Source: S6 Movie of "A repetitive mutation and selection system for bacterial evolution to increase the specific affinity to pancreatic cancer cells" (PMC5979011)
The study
The author put bacteria (E. coli and B. subtilis) through repeated cycles of UV mutagenesis, negative selection on immortalized normal human pancreatic ductal epithelial cells (HPDE) and positive selection on the pancreatic ductal adenocarcinoma line MIA PaCa-2, then tested how the bacteria interact with each cell type.

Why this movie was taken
The two cell lines are normally grown in different media, so this movie and a companion one with HPDE cells were made under identical culture conditions. Here MIA PaCa-2 cells, on glass coated with a fibronectin fragment (FN7-10) in Keratinocyte SFM with supplements, have received live B. subtilis BSUV9c, a clone obtained after 9 mutation/selection cycles. Single-panel DIC (transmitted light, no fluorescence), filmed before any washing or fixation. Recorded for 3 min in 90 frames, so about 2 s apart (calculated); time since the bacteria were added is not stated. No scale bar.

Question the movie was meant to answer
How do the bacteria behave around these cells in this medium, and do they attach, where and for how long?

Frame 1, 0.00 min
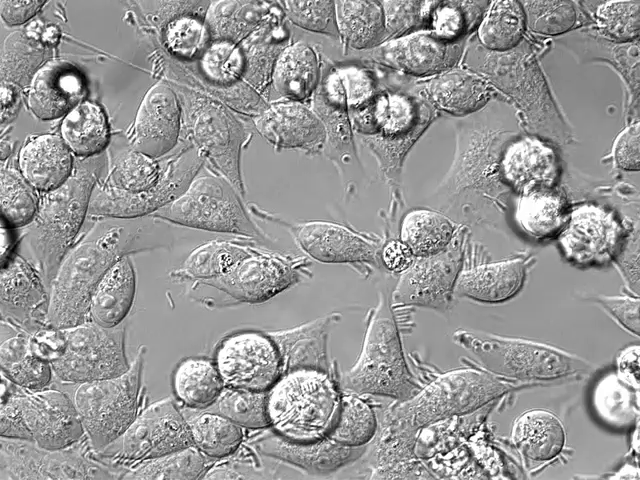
MIA PaCa-2 cells, a pancreatic carcinoma line, share the chamber with live B. subtilis BSUV9c, and the question is whether this clone finds, holds and stays on the cancer cells in HPDE medium. The cells probably grip the FN7-10 coating through integrins that recognise its RGD and synergy sites. This line typically mixes spread and loosely attached round cells, and both are here: flattened, spindle-shaped cells with visible nuclei and vesicles, and bright, refractile spheres, some perhaps mitotic and others, with blebbed surfaces, possibly dying. B. subtilis is a Gram-positive rod that normally swims with flagella spread over its body and can collide with a surface, then leave or stick.

Many rods are already at the cells. They line up side by side like comb teeth along cell margins, some apparently touching by one pole, and cluster at the tips of spindle cells and over one large rounded cell. The open fibronectin between cells is nearly empty, with one isolated rod, which suggests a preference for cells over the coating. The even, blunt rods look more like bacteria than retraction fibres, although fibres may be mixed in at some edges. A single frame cannot separate firm attachment from a passing visit; persistence in the next frames will.

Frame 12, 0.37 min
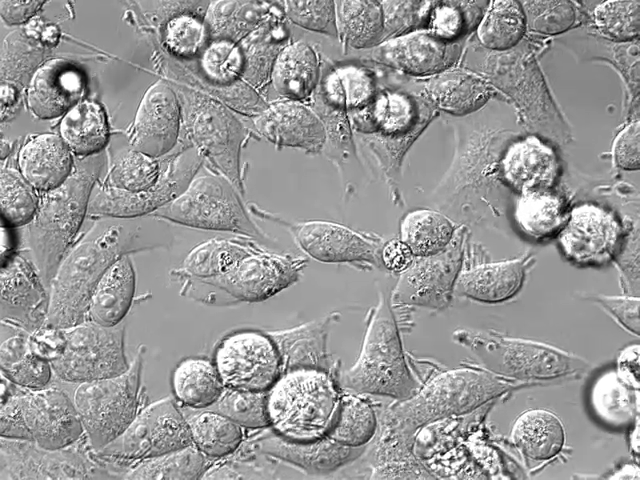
The bacteria now separate into a held population and a mobile one. Over 22 s most rods keep their places: the comb between the two neighbouring cells, the row along the triangular cell's flank and the rods over the large rounded cell all persist. That argues against these being chance passes, though 22 s cannot show that the bond is durable, and rods held by a pole could still pivot.

The lone rod that lay over open fibronectin appears to cross to the nearby oval cell, where it now projects from the edge. On the way it keeps turning, lying flat in some frames and seen end-on in others, so it is probably suspended just above the coating and diffusing rather than dragging along it. It needs the whole 22 s to cover a couple of body lengths, whereas B. subtilis swam at about 16–24 µm/s in other work (PMC9069135), so it is not swimming steadily here. Other rods touch the elongated cell's upper margin. The MIA PaCa-2 cells barely change shape, so the redistribution comes from the bacteria.

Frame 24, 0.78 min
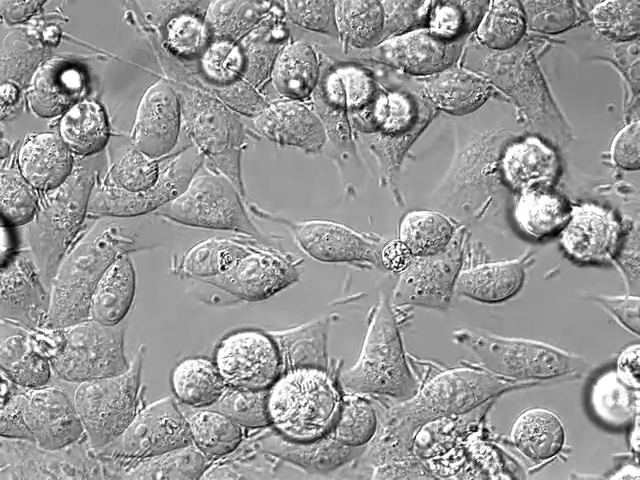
BSUV9c keeps exchanging between held and mobile rods, and one rod can apparently be followed from cell to cell. The rod at the oval cell's edge stays only a few seconds. From about 0.44 to 0.64 min a single rod steps back across the gap, roughly half a body length per 2 s and turning as it goes, and reaches the tip of the paired oval cells. That pace suits diffusion or slow drift better than free swimming, although exchange between frames cannot be excluded. At that tip another rod has been held obliquely since about 0.57 min; by 0.74 min two rods stand upright side by side, as expected if one pole is held and the free end swings.

The comb between the neighbouring cells and the rods over the large rounded cell persist, so some contacts have now lasted about 47 s. The row on the triangular cell's flank changes from evenly spaced rods to a crossed bundle near 0.71 min while staying rooted at the same margin, again fitting free ends on held poles. Rods also visit the elongated cell's upper margin and leave. The MIA PaCa-2 cells barely move, so bacterial motion or fluid drift, rather than cell protrusion, probably drives these encounters.

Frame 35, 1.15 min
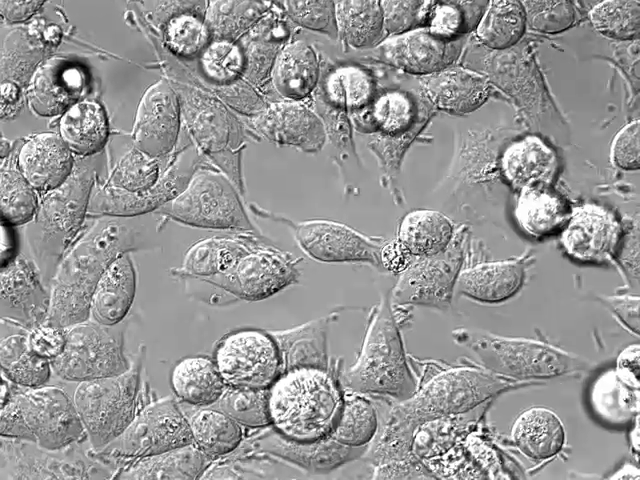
BSUV9c is still making new contacts, and two of them now last beyond a touch. One rod, lying near the chain of bright rounded cells at the start, moves stepwise over about 8 s to the side of the uppermost one. A rod then projects from that margin from about 0.91 min to the end, roughly 14 s, although 2 s sampling cannot prove it is the same bacterium. At the tapering cell nearby, a rod first lies along the edge at 1.01 min, then one or two stand out nearly perpendicular. That order fits side-on landing followed by pivoting on a held pole, though a replacement is possible.

Other contacts fail: the two rods at the tip of the paired oval cells are gone by about 0.88 min, having stayed roughly 10–20 s, and others cross the gaps and vanish within a few seconds. The comb and the rods over the large rounded cell now last about 69 s, pointing to adhesion, perhaps through surface proteins or cell-wall polymers at the pole. The MIA PaCa-2 cells keep their shapes, with no visible engulfment, but they are active inside: a vesicle in the elongated cell's tapered end shifts toward the cell body by about one bacterial length.

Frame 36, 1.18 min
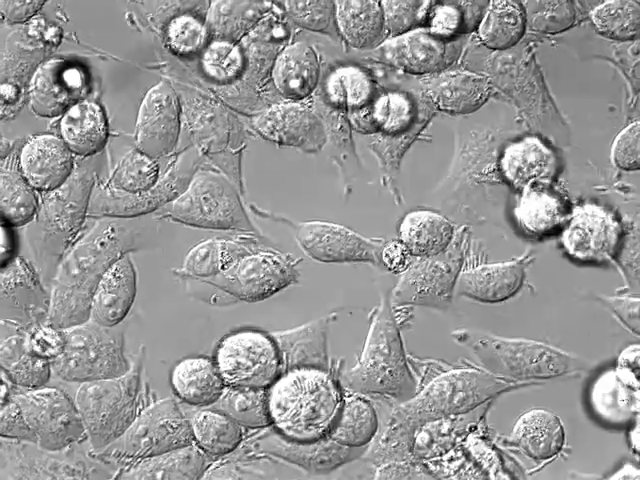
In these 2 s the BSUV9c rods already held on MIA PaCa-2 cells stay held. The comb between the neighbouring cells, the stack beside the triangular cell's upper flank and the fringe over the large rounded cell keep their places. They look crisper or fainter because the focal plane moves across the whole field, so differences in single rods cannot be read as wobble here.

The mobile population is what turns over. The rods seen at and beside the elongated cell are no longer visible, having drifted or swum on, or left the focal plane. At the free flank of the comb's right-hand cell a faint rod now meets the margin where none was distinct before, possibly a new contact, though one frame cannot show capture. The contrast suggests that contact with a cell, more than with the coating, restrains the bacteria. The cancer cells show no visible response.

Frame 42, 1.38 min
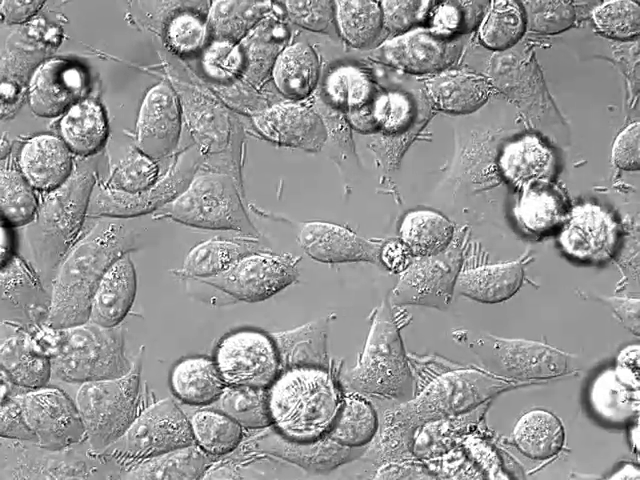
BSUV9c gains a new end-on contact while its longest ones continue. A rod that reached the free flank of the comb's right-hand cell at the start of this interval now stands out from that margin, and it keeps the same foot for about 12 s. It attaches without visibly lying along the cell first, so capture by one pole on arrival is probable. The comb between the neighbouring MIA PaCa-2 cells and the fringe over the large rounded cell have now lasted about 83 s, supporting adhesion over repeated chance collisions, and the rod beside the thin process at the right-hand cell's tip also stays.

A small group of rods persists beside the thin process trailing from the lowest bright cell in the chain. They are seen lying across it, then tilted, so fine extensions may hold bacteria as well as cell bodies, though some could be resting on the coating nearby.

In the gaps, single rods appear for one frame and are gone 2 s later. The focal plane moves until about 1.28 min, so the parallel rods that become distinct between the triangular cell and the cell below it were probably there already. The cells still show no clear response.

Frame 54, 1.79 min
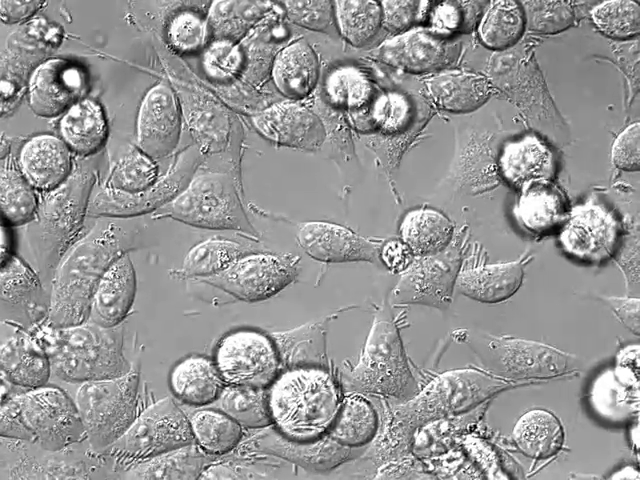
BSUV9c shows how unequal its contacts are: some outlast the interval, while others let go. The comb between the neighbouring MIA PaCa-2 cells and the fringe over the large rounded cell reach about 107 s, and the rods beside the uppermost bright cell also stay. At the tapering cell two rods, present since about 1.05 min, stand out side by side from nearly fixed feet. They splay at 1.72 min, lie parallel again at 1.75 min and are oblique at 1.79 min, the best sign yet of free ends swinging around held poles. Close by, where this cell meets its neighbour, another rod arrives by 1.75 min.

The end-on rod on the free flank of the comb's right-hand cell is lost by 1.52 min after about 20 s, and the rods beside the thin process leave by about 1.42 min. A blurred rod lingers in the gap beside the triangular cell, tilting and drifting, so it is probably suspended above the coating rather than stuck to it. Variable numbers of polar bonds could explain this mix. The cancer cells keep their shapes, but a vesicle in the elongated cell travels outward to its tip by about 1.65 min, probably ordinary transport along microtubules rather than a response to bacteria.

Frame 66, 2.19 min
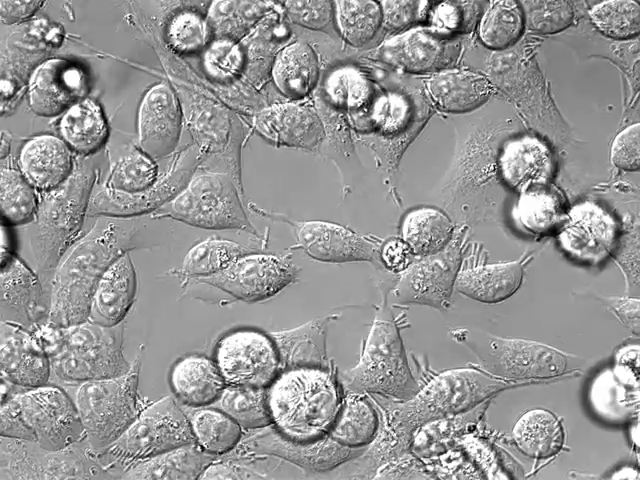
The durable BSUV9c contacts survive another 24 s while a long one ends. The two rods that stood on the tapering cell's flank for about 44 s are gone by 1.82 min, one frame after lying oblique, so a swing to a shallow angle came just before loss. A newer rod at the junction of that cell and its neighbour stays throughout with only small changes. The comb between the neighbouring MIA PaCa-2 cells and the fringe over the large rounded cell have now lasted about 131 s. Held poles with several adhesive bonds would explain this stability, though the bonds themselves are not visible.

Beside the uppermost bright cell the pair of rods thins to one oblique rod, which is still there at the end. The blurred rod in the gap beside the triangular cell drifts toward the row between that cell and the one below by about 1.96 min, where rods then stand with free ends pointing into the gap; it may have joined them. A new rod stands above the paired oval cells at 2.19 min. The thin spread cell's margin becomes clearer in a single frame, together with detail across the whole field, so that is an imaging effect rather than spreading. The cancer cells keep their shapes.

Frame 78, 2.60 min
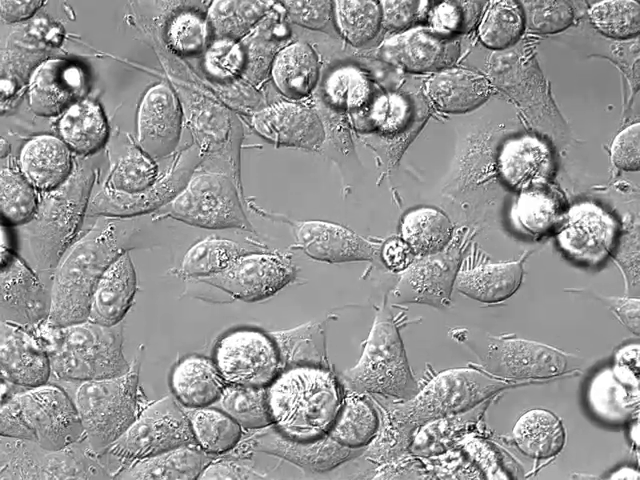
The BSUV9c comb between the neighbouring MIA PaCa-2 cells now gives a clear sign of polar tethering. Its rods stay rooted along the right-hand cell's margin, a site occupied for about 156 s in total, but their free ends move: one or more lean outward at 2.53 min, and 4 s later the row is fanned closely together. A held pole with a loose free end explains this best; Brownian motion, flagellar rotation or local flow could supply the push, and the similar tilt of neighbouring rods may reflect crowding.

Long contact is still reversible. At that cell's outer tip a rod had lain beside the thin process since the start. A rod there points sharply outward at 2.36 min, lies along the process again at 2.39 min and is gone at 2.43 min, leaving the process alone. If it was one bacterium, it held on for over 140 s before swinging and letting go. Another rod visits the tip for a single frame at 2.56 min without staying.

A rod comes to lie along the elongated cell's upper margin at 2.53 min and is still there 4 s later, too recently to call it captured. The fringe over the large rounded cell persists, and the cancer cells show no clear response.

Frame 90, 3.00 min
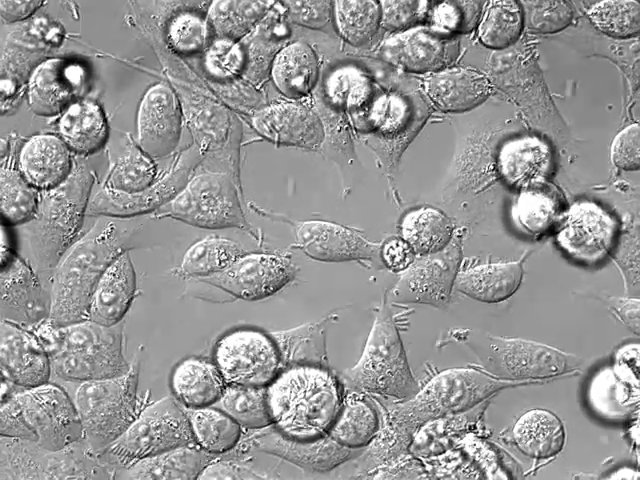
BSUV9c ends the movie still attached to MIA PaCa-2 cells, and two contacts show how attachment can end. The rod along the elongated cell's upper margin stays side-on until 2.93 min, about 24 s, then a rod stands upright at the same place at 2.97 min and is gone at 3.00 min. Peeling from side-on to end-on before release would explain this order. On the margin beside the comb a new rod lands end-on by 2.77 min, stands for about 8 s, tilts over at 2.93 min and is lost by 2.97 min.

The comb reorganises as that rod arrives: its tall fan leans and by 2.87 min is a row of shorter-looking projections along the same margin, a site occupied for 180 s. Held rods tilting out of the focal plane could cause this, as could losses or exchange. The adjoining row on the left-hand cell is no longer distinct in the last frame. By the tapering cell, rods near the junction point in new directions from about 2.80 min, which may be pivoting or newcomers.

The fringe over the large rounded cell persists while its rods reorient, and one oblique rod remains beside the uppermost bright cell. The cancer cells show no clear response. Durable, mobile tethering and continual turnover coexist in this medium.

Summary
BSUV9c forms two exchanging populations around MIA PaCa-2 cells: tethered rods and mobile rods that touch and leave. At 0.00 min, rods already lined cell margins, spindle tips and the large rounded cell. The comb between two neighbouring cells and the fringe over the rounded cell persisted as sites to 3.00 min, although identical occupants cannot be proved at 2 s sampling. Many rods appear to be held by one pole. Two rods at the tapering cell stood on nearly fixed feet from about 1.05 min, splayed at 1.72 min and were gone by 1.82 min, and around 2.53–2.60 min the comb fanned. Adhesive polar bonds with a free end moved by Brownian motion, flagella or flow probably explain this.

Retention was reversible. The lone rod touched the oval cell near 0.37–0.44 min, then a rod crossed back to the paired oval cells' tip by 0.67 min, and both rods there were gone by 0.88 min. It moved about half a body length per 2 s, far slower than free swimming in other work (PMC9069135). Rods seen in one frame only could be swimmers or could have left focus. The cancer cells mostly kept their shapes, vesicles moved both ways in the elongated cell's tapered end, and no engulfment was visible.

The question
The movie answers it partly. BSUV9c does associate with MIA PaCa-2 cells in this medium, mainly at margins, tips and some rounded surfaces, often end-on. Contacts range from single frames, through about 20 s (free flank of the comb's right-hand cell, 1.18–1.48 min), 24 s (elongated cell, 2.53–2.93 min) and 44 s (tapering cell), to sites occupied for the full 180 s. Most passing rods leave. True dwell times remain unknown: the oldest contacts began before filming and may outlast it, and rods can exchange between frames. Without washing, bond strength is untested. In the HPDE companion under the same conditions, many rods pass over cells and coating, but only isolated ones stay through most of a sampled 40 s, with no combs like these. That supports preference for the cancer cells, from one field each. The wild-type strain on MIA PaCa-2 cells, filmed under the standard assay conditions, also shows few such rows, but the effect of selection needs both strains in one medium.

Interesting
1. Held rods often stand in parallel rows. Crowded polar tethers, or an adhesive pole, could produce this. I am fairly confident of the arrangement but not of its cause, and some projections could be retraction fibres. Fluorescent bacteria, a membrane dye and faster imaging would separate these; flagella-less or surface-protein mutants would test the mechanism.

2. Neighbouring cells seem to carry different loads: the large rounded cell is densely fringed from the start, while the isolated smooth round cell shows only a few rods at its edge. Parallel rods on that cell become clearer after the focal plane moves near 1.2 min, so part of the contrast is which plane is seen. Confidence is low to moderate. Z-stacks with viability, mitotic and surface-glycan markers would test whether receptor level, cell-cycle stage or dying matters.

3. Swinging often comes just before release. Rods lay oblique at the tapering cell one frame before loss, a rod at the comb cell's tip pointed outward at 2.36 min and was gone by 2.43 min, and the side-on rod on the elongated cell gave way to an upright one at 2.97 min and none at 3.00 min. Progressive loss of bonds, or flagellar force, could explain this. Confidence is moderate, since exchange and defocus can mimic it. Single-bacterium tracking at video rate under controlled flow, comparing motile and non-motile clones, would measure detachment.

